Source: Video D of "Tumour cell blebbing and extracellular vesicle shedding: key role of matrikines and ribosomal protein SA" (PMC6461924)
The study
The authors treat cultured human cancer cells with elastin degradation products (EDPs), a mixture of soluble peptides made from purified bovine elastin, and ask how these matrix fragments affect the cells' shape, surface and behaviour, and through which receptor and signals.

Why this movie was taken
It is one of several live recordings of EDP-treated cells, here with neighbouring cells in the same field. The cells are most likely HT-1080 human fibrosarcoma cells, the line used for the paper's live imaging, though the caption does not name them. The live-imaging methods give EDPs at 50 µg/mL, at 37 °C or similar on a heated stage with 5% CO2. The picture is a single greyscale panel that looks like phase contrast, with no fluorescent marker visible; bright and dark tones are optical contrast, not a reporter. About 60 frames; no clock or scale bar is printed, and the frame interval, the time since EDPs were added and the scale are not known. No untreated cells are shown.

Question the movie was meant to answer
In the presence of EDPs, how do the shape and surface of neighbouring cells behave over time, and what, if anything, happens in the space between them?

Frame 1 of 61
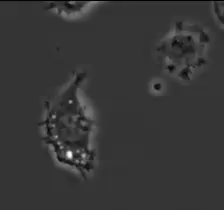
Fibrosarcoma cells on a dish hold their shape through a balance between the actomyosin cortex under the membrane, which contracts, and adhesions that anchor the cell to the substrate; Rho- and Rac-family signalling tunes both. Where the cortex weakens or detaches, internal pressure can push out a bleb; where actin polymerises, the edge extends as a lamella or spikes. In other work, elastin peptides act through receptors such as the elastin receptor complex and integrin αvβ3, so matrix fragments could plausibly shift this balance, or the release of membrane vesicles. The movie will test that only descriptively, as no untreated cells are shown.

The central cell is attached and elongated, drawn into a narrow, probably adherent tip at one end. Short spikes along its flank could be filopodia or retraction fibres, and the refractile granules gathered at the opposite end and along that flank are probably vesicles or lipid droplets. Its neighbour is rounder, with dark knobs around its margin that may be blebs or ruffles; motion will distinguish them. Open space separates the two, holding only a small round body beside the neighbour, either a shed fragment or debris. The cells may already be responding, since the time since EDP addition is unknown.

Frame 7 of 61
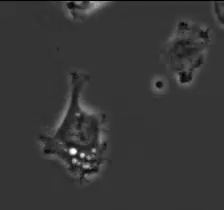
The central cell is polarising. Its narrow tip stays anchored while the cell body shifts away and the process thins into a stalk, as expected if the cortex contracts against a held adhesion. The flank that carried spikes straightens by frame 4 and bows inward by frame 7, the shape an edge takes under tension between two adhesions. Below that arc a side lobe is left standing, mainly because the edge there keeps its reach while the flank above withdraws, so it is probably an adhesion site more than a new outgrowth. Ragged dark folds keep re-forming along the broad end and the opposite flank, probably actin-driven ruffles. So the stalk looks more like a retained tail than a leading tip.

Granules thin out along the retracted flank and collect between nucleus and broad end, suggesting organelle redistribution, though focus could contribute.

The neighbour's marginal knobs change shape and place from frame to frame and its body lengthens. Such turnover cannot separate ruffles from blebs without a known frame interval, and some knobs are compact; but the body stays flat and grey, unlike the rounded, bright-haloed cell in the study's own recording of reversible blebbing. The small body beside it stays round and hardly moves, and no visible contact bridges the gap.

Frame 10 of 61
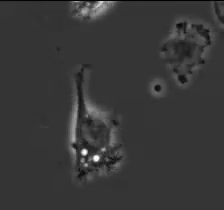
The central cell resolves a tug-of-war between its attachments by giving up its side lobe. The lobe narrows to a pointed process while its tip stays in place through frame 9, then collapses by frame 10 to a small nub on a nearly straight flank. Slow thinning followed by quick recoil suggests actomyosin tension overcoming the lobe's adhesion. Meanwhile ruffles spread on the opposite side of the broad end and the nucleus moves that way, so the cell is probably turning its front. The stalk thins and lengthens, but its tip also reaches slightly farther out, so "retained tail" was too simple: that end can still protrude.

Behind the ruffles, an elongated refractile granule in frame 8 is replaced by one large round one, which suggests two vesicles merging. Macropinosomes formed by ruffling are now another candidate besides lipid droplets.

The neighbour ruffles around most of its margin, without one dominant front. The small round body stays separate, and no contact crosses the gap.

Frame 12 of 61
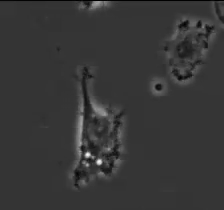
The central cell is building a broad front along the flank that faces the neighbour's side of the field, which supports the earlier idea that it is turning. Smooth membrane there in frame 10 gains separate dark folds in frame 11, and these join into a nearly continuous ruffled band by frame 12. Such spreading fits Rac-driven branched actin switching on along an edge, though no signal is measured here. The nucleus, large granules and opposite flank shift toward this band, so the body is moving, not just ruffling. The trailing flank bows inward between the stalk tip and a broad-end corner that extends the other way, so polarity is still contested. The stalk swings with the body, and its tip pulls back slightly while keeping small spikes.

The two large granules stay separate and travel with the cytoplasm.

The neighbour's rounded lower knob becomes a ruffled crescent in frame 12, which could be a ruffle re-forming or a bleb being retracted under a new cortex. A third cell, only partly in view beyond the stalk, is brightly refractile in frames 10 and 11 and has almost left the field by frame 12, so it is probably rounding up or pulling away. The gap remains unbridged.

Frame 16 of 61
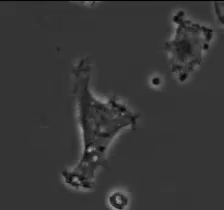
The central cell has not settled on one broad front: it splits the ruffled flank into competing protrusions, so the earlier reading of a turning front was premature. The band's lower part withdraws over frames 13–15, while its upper part gathers into a pointed, spiky arm reaching into the gap. The flank left behind tightens into a smooth concave arc, consistent with contractile tension between adhesions. The stalk, far from being a passive tail, gains faint side spikes from frame 13 and widens into a thin, pale sheet, and the opposite end fans into a ruffled crescent. Rac-type protrusion is probably active at all three ends. The large granules dim, perhaps because the cell flattens, though focus could do this.

The neighbour becomes more angular; a spike at one corner gives way to rounded knobs on a neck, so blebs remain possible alongside ruffles. The small round body shifts slightly, suggesting loose attachment. A separate ring-like round body, probably drifting in, appears in frame 16. No contact crosses the gap.

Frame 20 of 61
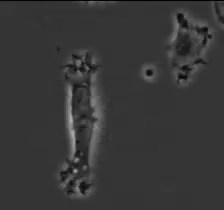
The central cell resolves its three-way contest by dropping the side arm and becoming a spindle with two ruffling ends. Over frames 17–19 the former stalk broadens into a thin, ruffled lamella, while the arm, its tip still holding, loses its continuous ruffles and keeps only two dark tufts. By frame 20 the arm is gone except for small spikes, and the body has sprung away from the gap. Such slow weakening and then recoil within one frame repeats the earlier side lobe's loss, so actomyosin tension again probably overcame failing adhesions. The straight, bright-haloed flanks suggest a thicker, taut body stretched between the two ends. The large granules stay near one end and are still bright, so their earlier dimming was probably focus.

The neighbour narrows, one flank smooths, and ragged folds gather at its corners, looking more like ruffles than round blebs here. The small round body, which hardly moved up to frame 15, now shifts in steps of up to about one and a half of its own widths, not all in one direction. Ring-like bodies pass close to the neighbour in frames 17–19 and are gone by frame 20, so currents in the medium could be moving both. Faint specks where the arm lay could be residue or compression. Nothing bridges the gap.

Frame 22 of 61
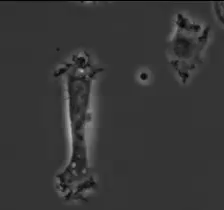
The central cell keeps its bipolar state: it holds tension along the spindle while both ends go on protruding, and neither yet wins. At the granule-poor end, the lamella breaks up by frame 22 into a knobbed tip and two side arms, suggesting that actin assembly has become concentrated in separate patches. A bright spot behind the tip could be a new macropinosome or just a thick fold. The granule-bearing end pushes out a spike in frame 21, then reshapes into a wider ruffled crescent, and its granules move slightly that way. The shaft between narrows toward this end, while the lost arm's remnant shrinks to a nub, consistent with contractile tension.

The faint specks are gone by frame 22, so compression now seems likelier than residue.

The neighbour's folds shift around its corners as one end tapers, without a stable front. The small round body barely moves in frame 21, then steps about one of its own widths toward the central cell in frame 22. A speck beside the central cell's tip stays fixed, so this is real movement and not a shift of the whole field, which fits drift or a loose attachment. No contact crosses the gap.

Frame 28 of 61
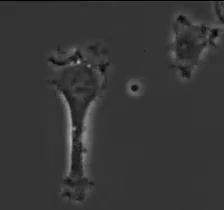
The central cell breaks its bipolar stalemate: the granule-poor end becomes the dominant front and the other end is turning into a tail. The separate knob and side arms join into one ruffled band by frame 23, which fans out through frame 28 into a broad sheet. Side spikes appear at its base in frames 26–27, and its bright edge halo fades as it flattens. Rac-type actin assembly has probably merged along this edge. The nucleus moves toward the front and rounds from a slim oval, while the shaft thins, as expected if contraction pushes or pulls the body forward. The opposite end keeps its place but narrows and ruffles less, and granules there move up the shaft.

Bright spots persist behind the front across frames, favouring vesicles, possibly macropinosomes, over a fold.

The neighbour becomes triangular, with ruffles and rounded knobs at its corners but little travel. The small round body drifts closer to the central cell, past a fixed speck, and nothing bridges the gap.

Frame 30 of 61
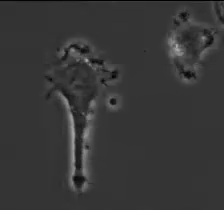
The central cell confirms its front-rear choice by dismantling the rear. The ruffled end condenses into a dark bar in frame 29, then a compact knob by frame 30, drawn slightly toward the body while a side spike stays put, probably a retraction fibre. Loss of Rac-type protrusion plus actomyosin contraction would explain this, with the tail still partly anchored. The nucleus barely moves, so the cell is shortening from behind rather than advancing. The nub beside the thinned shaft persists.

A refractile granule in the shaft travels toward the nucleus, by transport or by cytoplasm squeezed forward. The front again splits into separate ruffles, with a forked arm extending toward the gap.

The neighbour pulls in its outward-facing arm. A bright, grainy patch covers its gap-facing side in frame 30; thickened or folded membrane could cause this, but so could a floating body passing over it, like those seen in frames 17 and 19. In the same step the small round body jumps about four of its own widths toward the central cell, its largest move so far, ending near the new arm without visible contact. A current carrying both is a simple explanation, and capture by the cell is not shown.

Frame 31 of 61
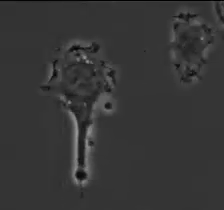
The central cell keeps reeling in its rear. The tail knob rounds up and moves a short way toward the body, now trailing a thin thread in line with the shaft, probably a retraction fibre still stuck to the dish. The side spike noted earlier is gone, so that attachment has probably let go. The shaft's nub is carried forward with the tail, as expected if actomyosin contraction is shortening the whole rear.

Ruffling now wraps the broad end in separate patches at the front and on both sides, while the forked arm draws back into a compact ruffled lobe. The cell has therefore settled its rear but not a single leading direction. Bright granules appear near the shaft's base, vesicles by position, though focus could reveal them.

The neighbour lies flat as an oval ruffled around its margin, and the bright patch is gone after a single frame. That brevity suits a floating body that has moved on at least as well as a fold that collapsed. The small round body moves closer to the central cell's flank, without clear contact.

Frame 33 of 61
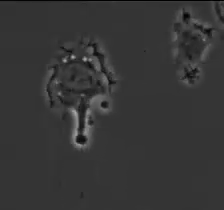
The central cell's tail has lost its hold and is recoiling. The knob creeps toward the body until frame 32, then jumps much farther by frame 33, the slow-then-fast pattern expected when actomyosin tension breaks a remaining attachment. The thread's far end stays where it was, now separated from the knob, so it is probably a retraction-fibre remnant left on the dish, though a compression residue is possible. The nub follows but travels less than the knob, so the shaft is shortening along its length rather than only at its tip.

The nucleus hardly advances but widens across the cell, probably as the body spreads sideways. Scattered ruffles join into long bands along both flanks, giving a broad, fan-like front, and bright granules line up between nucleus and front, again compatible with macropinosomes.

The neighbour gathers its ruffles into a knob, a ridge and a star-shaped tuft at its corners without travelling. The small round body edges closer to the central cell, and nothing bridges the gap.

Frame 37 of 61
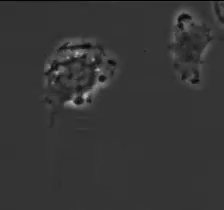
The central cell finishes pulling in its rear and becomes a compact, nearly stalkless body. After its jump by frame 33, the tail knob makes another long step by frame 34, less than half as far, then shorter ones that bring it to the cell margin by frame 37 while the shaft shortens behind the nucleus. The nucleus stays almost in place and rounds up until frame 36, so the retraction has gathered the cell up rather than moved it forward. Fast recoil and then slower shortening suits elastic release followed by actomyosin contraction. The thread's far end vanishes by frame 34, which weakens the retraction-fibre reading.

Ruffles break up and re-form, with one ridge at the front edge and another close to the nucleus by frame 37. Bright granules arc around the nucleus, as inward-moving macropinosomes would, though they are unproven.

The small round body travels four to five of its own widths along the rear flank as that margin draws in, keeping close to it, and by frame 37 it overlaps the cell edge. Moving with the margin suggests that the cell now carries it, so contact is likely. Adhesion, tethering or uptake cannot be separated.

The neighbour retracts its outer corner and broadens its star-shaped end into a two-fold lobe, without travelling or bridging the gap.

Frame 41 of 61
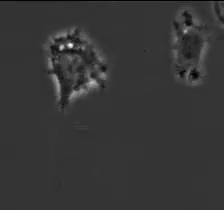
The central cell breaks out of its compact shape by building a new rear process rather than restoring the old one. The old tail's knob sinks into the rear margin, while thin, spiky membrane at the adjacent corner reaches out in frames 37–38, thickens into a wedge by frame 40 and narrows to a point by frame 41. The flank above it loses its ruffles, straightens, then bows inward, probably because actomyosin tension now pulls against a new adhesion. The nucleus barely moves, so this is mainly a reshaping.

The front ridge breaks into spiky ruffles. The scattered bright granules give way to two large ones between nucleus and front, compatible with macropinosome fusion, though focus could contribute. They do not keep moving inward, which weakens that earlier point.

The small round body stays at the cell's flank through frame 40. By frame 41 ruffles crowd that corner and it cannot be singled out, so uptake is unproven.

The neighbour narrows, ruffling mainly at both ends, and a bright spot appears behind one. Nothing bridges the gap.

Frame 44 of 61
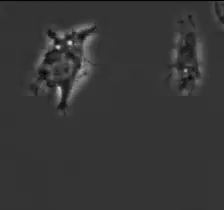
The central cell abandons its gap-facing corner and redistributes protrusion to new sites. As that corner withdraws by frame 43, it leaves a thin, straight thread whose tip stays about where the corner's spikes were, so this is probably a retraction fibre under tension rather than an outgrowth. By frame 44 only faint remnants persist beside a taut, nearly straight flank. Meanwhile the opposite flank ruffles outward and the front splits into two horns, one a long spiky arm. The new rear process narrows and gains a dark, spiked foot, supporting a fresh adhesion. The nucleus shifts slightly away from the gap.

The two large granules separate, then approach without merging, more like passengers in deforming cytoplasm than fusing vesicles.

The neighbour also changes polarity: one end thins to pale membrane with isolated tufts, while its body moves toward the more ruffled opposite end. A bright spot fades at the first end as another appears at the second, so transport is unproven.

Compression clips some margins in frames 43–44; nothing visible bridges the gap, and the small round body's fate remains unknown.

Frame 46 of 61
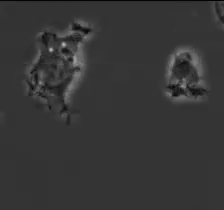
The neighbour now pulls its body toward one side, letting go of the end that had thinned. That end is reduced to a thread with one dark tuft in frame 45, then is gone by frame 46 as the body gathers into a brightly haloed dome. The opposite ruffles form a crescent, then a wider two-lobed band, but their edge barely advances. This suggests that actomyosin contraction and adhesion release pull the body toward a held front, though clipping in frame 44 hides where that front began.

The central cell shifts its body away from the gap. Ruffled membrane spreads along the far flank, and thin lamella fills much of the notch beside the rear process, whose foot fans and then sends out a spike, so that end is still protruding. The long front arm thickens, then broadens at its tip into a dark crossbar. Nucleus and both large granules shift the same way, supporting carriage with the cytoplasm. Two dark, rounded inclusions show beside one of these granules, toward the gap-facing flank, by frame 46. They could be dense vacuoles, thick folds or engulfed material such as the lost round body, but its entry was not seen. A short spike appears on the gap-facing flank, but nothing bridges the gap.

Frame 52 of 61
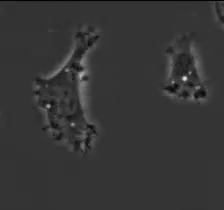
The central cell reverses polarity: the rear process becomes its broad front, and the old front arm becomes a tail. Ruffles fill the notch beside that process by frame 48, then a lamella spreads well past its foot by frame 52. The horn beside the arm sharpens to a spike in frame 48 and is gone by frame 49, leaving a taut, concave flank. The arm's tip stays near its place as nucleus and body move toward the new front, consistent with Rac-type protrusion ahead and contraction against a held tail.

The two large granules shift with the nucleus while shrinking or dimming. The dark pair of inclusions stays beside one of them, at the arm's base, over several frames, so they are persistent bodies rather than passing ruffles, of unknown origin. A bright granule appears behind the ruffles, possibly a new macropinosome. The short gap-facing flank spike is replaced by an attached knob, possibly a bleb or a fold; no shedding is visible.

The neighbour spreads again instead of following its pulled-in shape with forward movement. From frame 49 it re-extends pale, tufted membrane at its abandoned end while ruffling at the other. Small granules behind those ruffles give way to one large one, suggesting fusion, though focus could contribute. Nothing bridges the gap.

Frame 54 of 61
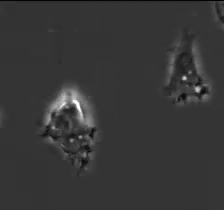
The central cell completes its polarity switch by tearing its tail free. Up to frame 53 the arm's tip holds and rounds into a compact knob, while the flank facing away from the gap loses its ruffles and pulls straight, and the new front narrows to a spiky point that advances. By frame 54 the whole arm has recoiled into a brightly refractile dome behind the nucleus, consistent with actomyosin tension overcoming the last rear adhesion and piling up thick cytoplasm there. Nucleus and granules move toward the front, which keeps advancing between two tufted corners, so this release accompanies real displacement, unlike the earlier tail retraction.

The gap-facing knob disappears with the arm, and no free body is seen in the gap; it was probably drawn in, giving no support for shedding.

The neighbour tapers its re-extended end into a slim process, while ruffles at its broad end break apart and barely advance. Its large granule stays put, and another bright spot appears beside a corner ruffle, either a macropinosome or a fold. Nothing bridges the gap.

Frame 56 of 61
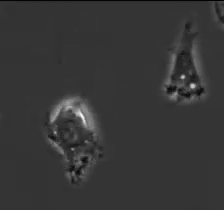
The central cell turns its rear release into sustained forward movement. Its front reaches farther out and its nucleus follows, moving about as far, while the refractile rear dome rounds in frame 55 and becomes uneven, less bright along its crest, by frame 56. Cortical contraction is probably still drawing the rear in as the piled-up cytoplasm redistributes. The front concentrates its ruffles on a narrower lobe: the far corner condenses and is pulled inward, while the gap-facing corner throws out a spiked tuft in frame 55 that has dwindled by frame 56. The nucleus closes on the two granules as they move apart, so they do not travel with it as a rigid unit.

The neighbour stretches in the opposite direction. Its slim process extends and gains a dark knob, while ruffles at its broad end regroup into a nearly continuous band without advancing. The bright spot beside its corner ruffle moves inward as a compact round body, favouring a vesicle, possibly a macropinosome, over a fold. Nothing bridges the gap.

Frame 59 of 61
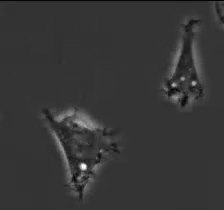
The central cell keeps advancing but spreads its protrusion to three sites, so it moves on without one narrow leading lobe. The gap-facing corner throws out a curved arm in frame 57, which fans by frame 59 into a thin, spiky lamella, while faint spikes at the far rear corner become a slim process. The front shoots out a spike by frame 58 that is still there in frame 59. The flank between front and rear process becomes long and concave, and the refractile dome flattens, suggesting actomyosin tension pulling on new adhesions as piled-up cytoplasm spreads. The nucleus shifts toward the gap and front. Two small dark bodies become visible in the flattening dome, possibly the pair seen earlier at the arm's base.

Behind the front ruffles, a bright vesicle appears in frame 57; a doublet with smaller vesicles in frame 58 gives way to one larger, brighter body by frame 59. This is among the better hints of macropinosome fusion here, though focus and unseen intermediates leave it unproven.

The neighbour thins its process into a stalk with a spiked, hooked tip. Its ruffled band splits into tufts, and a new bright vesicle arises behind one corner and moves inward, as macropinosomes would. Nothing bridges the gap.

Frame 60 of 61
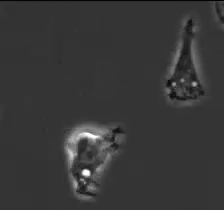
The central cell ends its three-way spread by releasing the rear process, which was still extended in frame 59 and is gone by frame 60. Its rear and long concave flank recoil into a rounded, brightly refractile margin, so the adhesion there was short-lived. Actomyosin tension probably broke it and piled cytoplasm up behind the nucleus, as in the earlier tail release. The nucleus and the large vesicle shift toward the front and gap. The front does not advance, however: its long spike is replaced by a blunt, transverse ruffle, correcting the impression that the spike was holding. The gap-facing lamella condenses into dark tufts but keeps its reach, so adhesion probably persists on that side.

The large vesicle stays bright, with smaller ones ahead of it, making a brief focus effect less likely for its appearance, though not proving fusion.

The neighbour loses its hooked tip, leaving a tapered point, while its separate tufts rejoin into one ruffled band with the central tuft drawn in. Its three vesicles barely move. Nothing bridges the gap.

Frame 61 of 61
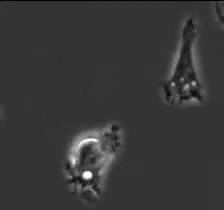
The central cell keeps drawing in its rear after losing the rear process. Its refractile margin shifts inward and smooths into a thin, even arc, as expected of a contracting cortex, while the nucleus moves toward the front and closes on the large vesicle. Protrusion spreads again: dark ruffles appear on the flank facing away from the gap, and the front's transverse ruffle gives way to a folded, slightly longer lobe. The gap-facing lamella refills between its tufts but pulls back slightly. The vesicle enlarges as smaller ones ahead of it become indistinct, compatible with fusion, though new folds could hide them.

The neighbour splits its ruffled band once more, pushing one corner outward. A fourth vesicle appears behind the ruffles, as macropinocytosis would produce, while the other three barely move.

To the end, both cells ruffle and remodel their adhesions repeatedly. No bridge or clear membrane shedding was seen in the gap, and without untreated cells none of this can be credited to EDPs.

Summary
Actin polymerisation pushes out ruffled edges, adhesions hold them, and actomyosin contraction probably pulls in whichever attachments weaken. These mechanisms are inferred, as no molecule is labelled. The central cell repeatedly changed polarity through this contest. It lost a side lobe by frame 10 and an arm by frame 20, becoming a spindle with two ruffling ends. One end fanned into a front by frame 28, and the other recoiled (frames 29–37), mainly gathering the cell up. A new rear process (frames 37–41) then became the front by frame 52. Tail release at frame 54 was followed by steady displacement toward that front to the end, even as side protrusions came and went and another rear process was lost by frame 60. By frame 61 the cell was compact, with a smooth refractile rear and one large bright vesicle.

The neighbour travelled less. It changed from a rounded, ruffled cell (frame 1) through angular shapes and a brief bright dome (frames 46–47) to a tapered cell with one broad ruffled end (frames 52–61), where bright vesicles accumulated.

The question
The movie answers this partly. Both cells keep ruffled or knobbed margins and change shape repeatedly (frames 1, 20, 33, 52, 61). Ragged bands look like ruffles, but compact knobs could be blebs, as shape and unknown timing do not separate them. Neither cell becomes the rounded, bright-haloed body ringed with knobs seen in the study's own recording of reversible blebbing. In the gap, a small round body already near the neighbour in frame 1 hardly moves until frame 15, approaches the central cell in steps (frames 16–33), overlaps its edge by frame 37 and cannot be singled out by frame 41. Dark inclusions inside that cell (frames 46–52) leave uptake open but do not show it. The body's origin was not seen, so it is not evidence of shedding or transfer. No bridge or clear membrane release appears. Without untreated cells or timing, none of this can be attributed to EDPs.

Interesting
1. Bright vesicles appear behind ruffles in both cells, and the central cell's enlarges in every frame over 57–61, about fourfold in bright area. They could be macropinosomes that fuse, supplying nutrients or taking up EDPs. Confidence is moderate for vesicles, low for fusion; lipid droplets and focus remain alternatives. Test with fluorescent dextran, labelled EDPs, a lipid dye and EIPA.

2. Processes thin or weaken while their tips hold, then recoil within a frame or two (frames 9–10, 19–20, 32–34, 53–54). Adhesion failure under tension may therefore set the pace of polarity changes. Confidence is high for the pattern, moderate for the cause. Test with labelled paxillin and myosin, traction microscopy and blebbistatin, with and without EDPs.

3. The round body starts moving as floating bodies pass (frames 16–19) and makes its largest jump, about four of its widths, between frames 29 and 30, while specks stay fixed; it then follows the central cell's retracting margin (frames 33–37). Flow followed by sticking fits best, but a thin unseen tether or capture is possible. Confidence in the movement is high; confidence in uptake is low. Test with differently labelled cell membranes, faster three-dimensional imaging and tracer beads.

